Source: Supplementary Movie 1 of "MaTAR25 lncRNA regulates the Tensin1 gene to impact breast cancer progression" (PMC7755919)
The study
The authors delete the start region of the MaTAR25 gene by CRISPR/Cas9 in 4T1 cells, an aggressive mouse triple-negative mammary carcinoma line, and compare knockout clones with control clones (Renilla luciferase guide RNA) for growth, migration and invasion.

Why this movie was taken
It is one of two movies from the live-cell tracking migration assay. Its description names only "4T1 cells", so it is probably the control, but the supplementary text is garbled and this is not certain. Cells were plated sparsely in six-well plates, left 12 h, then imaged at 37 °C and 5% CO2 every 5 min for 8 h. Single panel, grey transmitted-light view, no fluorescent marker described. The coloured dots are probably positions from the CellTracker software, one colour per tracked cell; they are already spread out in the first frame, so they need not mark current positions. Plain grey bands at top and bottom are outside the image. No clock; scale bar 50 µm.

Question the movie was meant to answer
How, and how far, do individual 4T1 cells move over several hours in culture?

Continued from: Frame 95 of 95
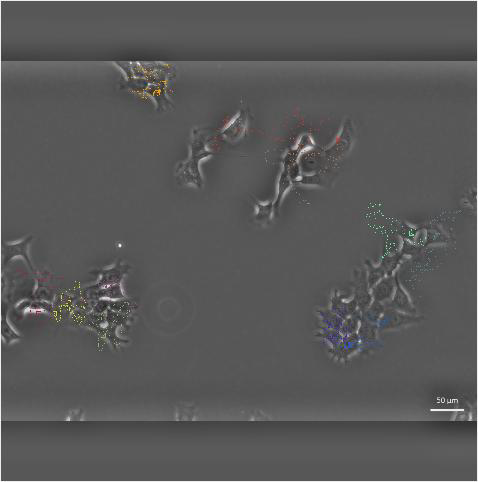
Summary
These 4T1 cells crawl by coupling protrusion, adhesion and contraction; contacts with neighbours and division repeatedly interrupt that cycle. None of the molecules was labelled, so this rests on cell shape. Attached, polarised cells in small groups were already reshaping by 15 min. An isolated pair divided in staggered fashion, giving four daughters by about 50 min, which respread and began scattering by 2 h. One daughter broke free and migrated (about 2 h 35 min), rounded undivided (3 h 5 min), respread (3 h 30 min) and rejoined its relatives by 4 h 20 min. Two other members joined the mid-chain cells instead. Meanwhile cells had linked into a taut chain, which broke into islands at about 5 h. Further cells divided beside their neighbours, notably around 5 h 25 min and 6 h 30 min–7 h 40 min, usually respreading within tens of minutes. The lower cluster tore at about 6 h 40 min and reconnected by 7 h 20 min. By 7 h 50 min most cells had re-adhered. Sixteen frames repeat the one before, so some times are good only to 10 min.

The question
Largely answered for this field, not for genotype. Individual cells move by short bursts of protrusion and rear release, with reversals, pulling by neighbours and pauses for rounding or division. Bursts covered about 20–60 µm in tens of minutes. The fixed dots compile whole tracks, while a small mark rides on each tracked cell. Followed this way, one member of the isolated family ended about 170 µm from its mother's start after a path of roughly 300–450 µm. The bridging cell's mark ended about 70 µm away, and three cells in the left, upper and lower groups ended only about 10–45 µm away, although their paths were hundreds of micrometres. The freed daughter made a loop (frames 25–53). Crowding and division make track identity uncertain, and path length depends on sampling. The companion movie's description is blank, so MaTAR25's effect is untested.

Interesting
1. Thin links repeatedly held cells back, then failed. Sparse 4T1 cells form E-cadherin-dependent tethers, and losing E-cadherin blocks them and speeds migration (PMC5862898). Here rounding coincided with tearing of the lower cluster (frames 79–81), followed by repair (89), so rounding may pull on links already under tension. Confidence is moderate for the timing and low for cause, especially as the recoiling cell later flattened without a visible split. E-cadherin and myosin reporters, laser cutting of links and mild myosin inhibition could test this.

2. Some cells rounded and respread undivided, including a recent daughter (frames 33–43). Interphase cells can round actively after partial loss of adhesion (PMC10165398), so this could be reversible adhesion loss that resets direction. Confidence is high for that episode, provided the lineage is right, and low for function. Paxillin and cell-cycle reporters, with front direction measured before and after, would help.

3. Daughters in contact sometimes respread faster: about 10 min mid-chain (frames 50–52), against a slower isolated family (9–15). However, some contacting pairs took 15–30 min (65–72), so confidence is low. Mitotic HeLa cells strengthen adhesion to neighbours (PMC10104879), which might help daughters re-attach. Timing many divisions on micropatterns, with and without neighbours or E-cadherin blockade, would test it.

